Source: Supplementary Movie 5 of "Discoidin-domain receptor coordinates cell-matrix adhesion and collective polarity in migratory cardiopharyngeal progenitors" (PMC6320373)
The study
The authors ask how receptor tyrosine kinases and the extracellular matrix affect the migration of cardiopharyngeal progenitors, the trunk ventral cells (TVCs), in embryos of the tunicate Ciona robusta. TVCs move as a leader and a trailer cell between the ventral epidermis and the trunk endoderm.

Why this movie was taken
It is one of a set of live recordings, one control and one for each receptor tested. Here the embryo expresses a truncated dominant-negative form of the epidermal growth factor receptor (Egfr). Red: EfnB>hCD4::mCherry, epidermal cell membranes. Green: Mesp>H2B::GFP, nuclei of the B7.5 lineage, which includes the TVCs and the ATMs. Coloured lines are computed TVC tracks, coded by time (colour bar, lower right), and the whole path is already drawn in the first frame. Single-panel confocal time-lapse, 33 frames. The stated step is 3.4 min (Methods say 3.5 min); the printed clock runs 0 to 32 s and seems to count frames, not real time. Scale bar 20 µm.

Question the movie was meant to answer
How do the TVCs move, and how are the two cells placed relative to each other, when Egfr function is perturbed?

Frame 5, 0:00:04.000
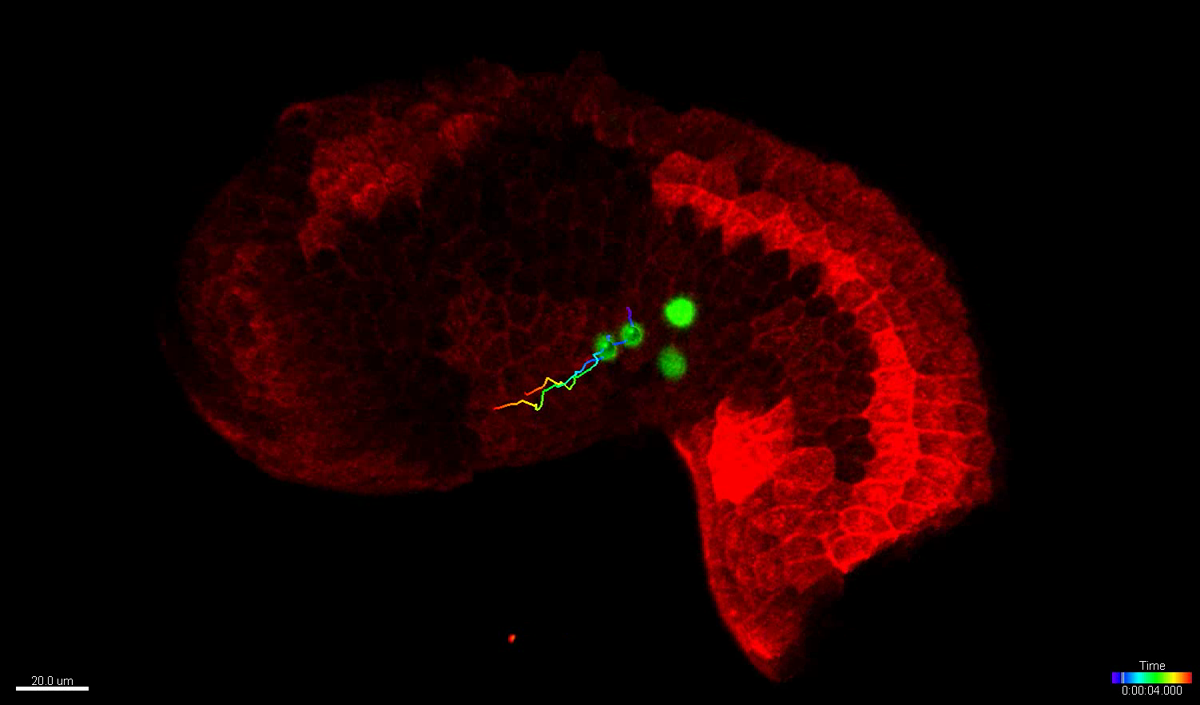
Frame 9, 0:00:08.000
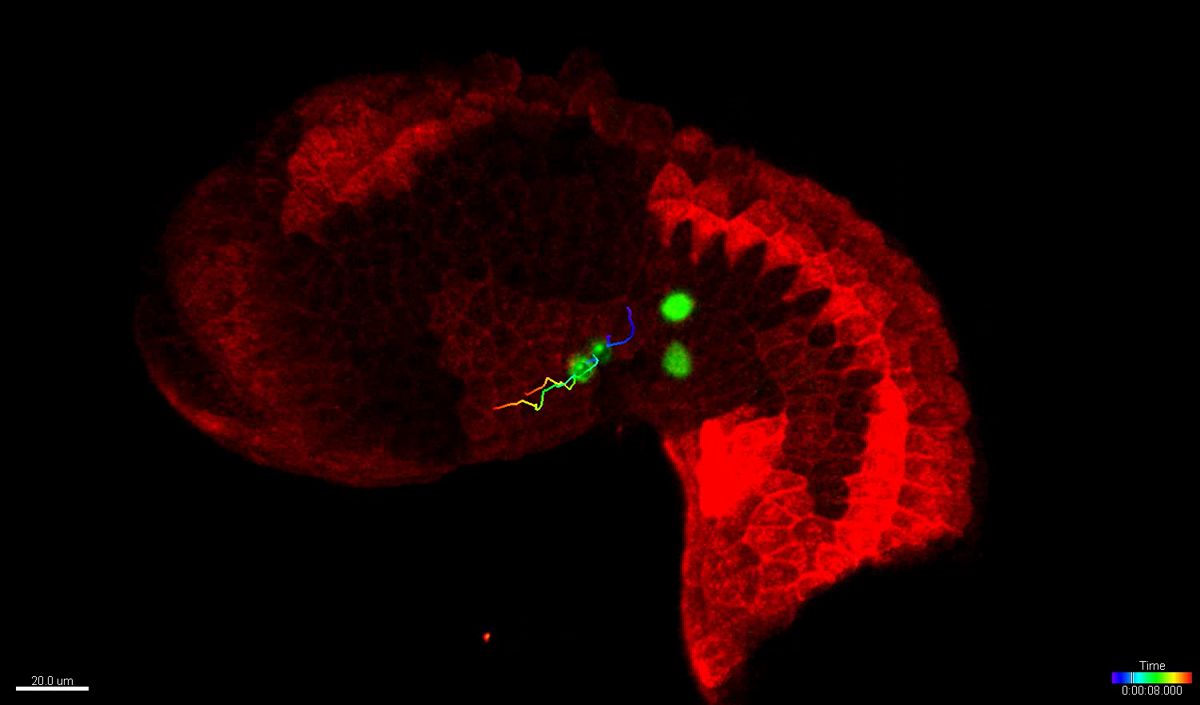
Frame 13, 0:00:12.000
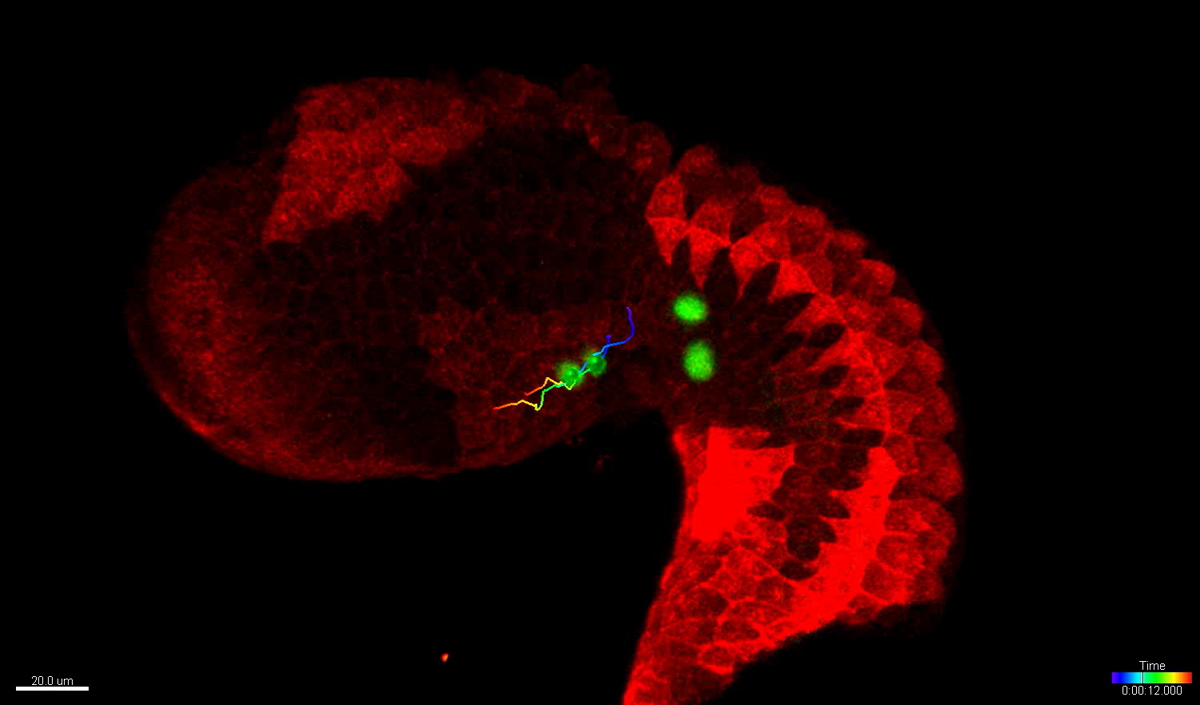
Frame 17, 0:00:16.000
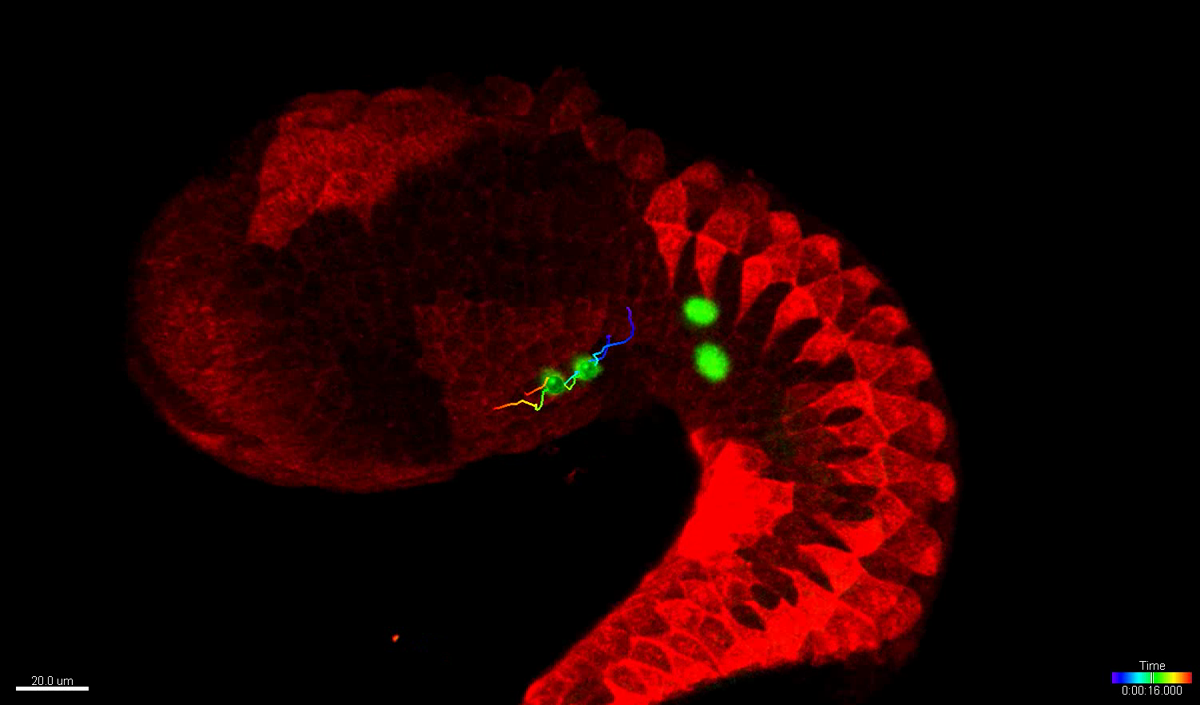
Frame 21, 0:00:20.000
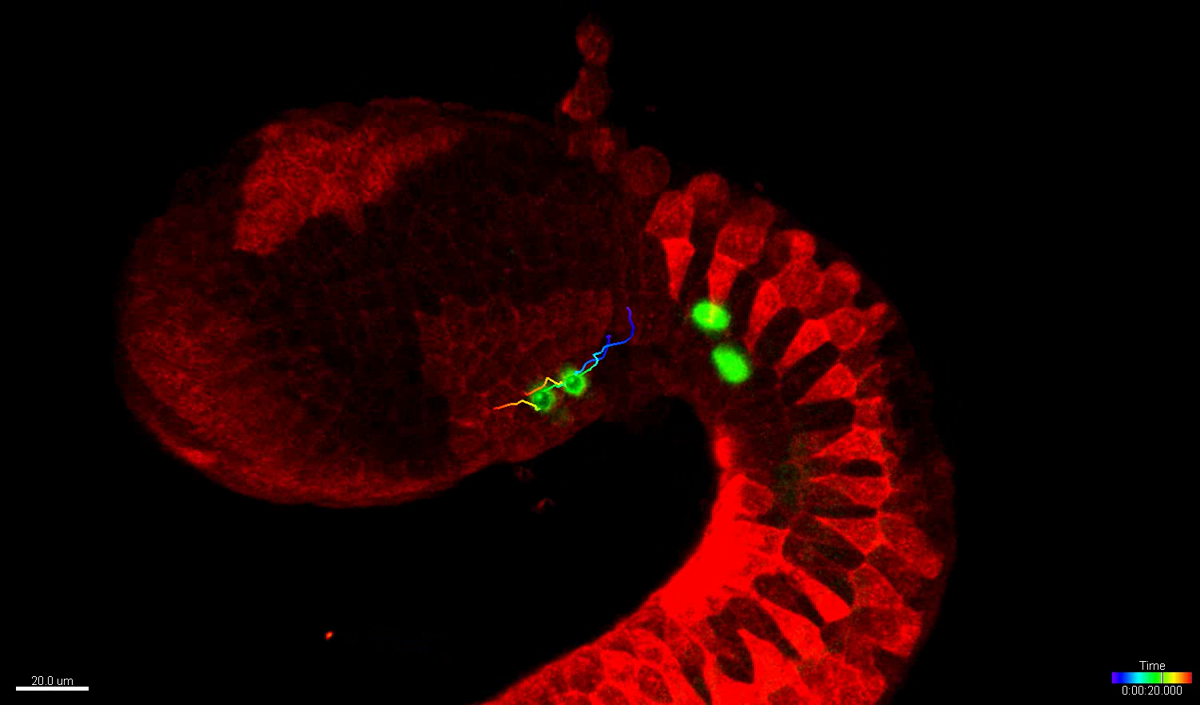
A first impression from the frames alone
Epidermal intercalation appears to sweep from the tail base distally, ending in nearly one-to-one alternation. Seen: at frames 5-6 the labelled dorsolateral band meets the unlabelled lateral cells along a fairly continuous border. Tapered unlabelled cells first push between labelled ones near the tail base (about frames 7-11), then midway (about 12-17), and farther along last (about 18-21). Labelled and unlabelled wedges end up alternating almost one for one, and many then become blunter and more rectangular. Known: ascidian tail epidermis settles into ordered longitudinal rows as the tail elongates. Inference: two neighbouring clones may interleave in a proximal-to-distal wave, with pointed cell ends as the advancing fronts. The notes report the wedges but not this spatial order. Rolling could reveal already mixed regions one after another, so confidence is moderate.

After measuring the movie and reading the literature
Tail skin cells interlock, mostly base first
As one sea squirt embryo's tail lengthened, two neighbouring bands of skin cells slid between each other like the teeth of a zip, and most cells near the trunk did so before most cells farther along, though not in a strict wave.

The tests that would settle the order, namely the same tracking in control embryos, in 3D, and with clone boundaries elsewhere, cannot be run on these files. What follows is one embryo and eleven cells.

The tail skin of an ascidian larva ends up as longitudinal rows of cells. This movie, made to follow heart precursors, shows one step of how that order arises, because a bright dorsolateral band lies beside a darker lateral clone. The interlocking is real. In frame 8 the five dark cells nearest the trunk are already wedges mostly 6-9 um deep, while the distal border is nearly straight. The distal border grows teeth in frames 12-15, wedges cross most of the band in 16-20, and near one-to-one alternation with blunt ends follows by 22-26. Both cell sets are in view, so rolling alone cannot explain it.

The order is only partly upheld. By frame 11, 5 of 5 proximal tips but 0 of 6 farther tips lay within 4 um of the band's dorsal edge (rank correlation 0.83). Three measurements speak against more than that. The first five cells show no base-to-tip order, and cell 8 is early. The farther tips also started farther away, which exaggerates the delay; scaled to each cell's starting gap, the correlation is 0.71 and cell 8 precedes two proximal cells. When seeds, edge and threshold were jittered, the correlation stayed positive (median 0.80, or 0.64 scaled), but clean separation survived in only 30 of 60 runs, or 3 of 60 scaled. So most proximal cells lead most distal ones; a travelling wave is not shown, and the delay, some 17-42 minutes, is rough.

A serious rival remains: timing changes near where the clones change, so clone width, cell number or last division could cause it. Cause and force are untested.

By eye, control Movie 1 and Fgfr-dn Movie 4 look compatible with base first. At the ventral border of Vegfr-dn Movie 3, labelled cells protrude near both ends at about the same time. Movie 2 cannot be judged. An Egfr-dn effect is unlikely but was not tested; the paper reports neither transcript nor TVC phenotype.

The source paper uses the epidermis as landmark and substrate and does not describe this. Tail elongation by rearrangement of postmitotic cells is known in Ciona, and notochord intercalation finishes anterior-first in Ascidiella. What is left as new is a clear live view of a known process and a tentative timing difference along one border in one embryo.

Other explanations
(1) Clone geometry: the timing changes near where the clones change (proximal cells face a dark clone, mid-tail cells a grey one, the distal band is a brighter clone), and distal tips start farther from the edge. Cell number, width or last division could set the delay. Not excluded, about 40%.
(2) Rolling reveals regions already mixed: against, the distal border is visible and unmixed in frames 8-10 and the proximal band edge stays at 67-80 px depth as read by hand; for, the distal tail twists and its edge shifts. About 7% for the interlocking; it may bias distal distances.
(3) Saturation hides early wedges in the bright distal band: saturated fraction rises 0.015 to 0.041, but dark cells stay visible and the positive correlation survives three thresholds. About 5%.
(4) Tail curvature or strain sets local timing: untested.
(5) Egfr-dn effect: about 5%; not tested against a matched control.

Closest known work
Nearest opened: PMC3458022, Ciona: tail elongates largely by rearrangement of postmitotic cells, with A-P signalling differences in tail epidermis; same process in general, no timing of row intercalation. PMC10986139 (opened): tail epidermis in longitudinal rows (dorsal and ventral midlines, four medio-lateral, two lateral); the end state, no live rearrangement. PMC8718802 (opened), Ascidiella: most anterior notochord cells finish intercalation first; similar order, different tissue and species. PMC10054466 (opened): nothing relevant in the passages found. PMC1934933 (abstract opening only): tail muscle cell behaviours. Left as new: only the live view and rough base-first timing for 11 cells of one border in one embryo. Older non-open papers on tail epidermal rows could not be read, so absence from print is not established.

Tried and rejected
Automatic edge tracing drifted into the saturated distal band, so hand-read nodes were used. Wedge amplitude was unreliable after about frame 13 because of grey-clone islands. Absolute gap alone was found to be biased by the greater distal starting distance, so clean separation and an exact delay were dropped. A smooth wave was rejected. At threshold 95 the gap of cell 10 falls to 0 from frame 17, probably a grey pixel at the edge and not a real contact. Single slopes of gap against time overlapped between groups (cell 8 closes as fast as proximal cells in frames 4-12).

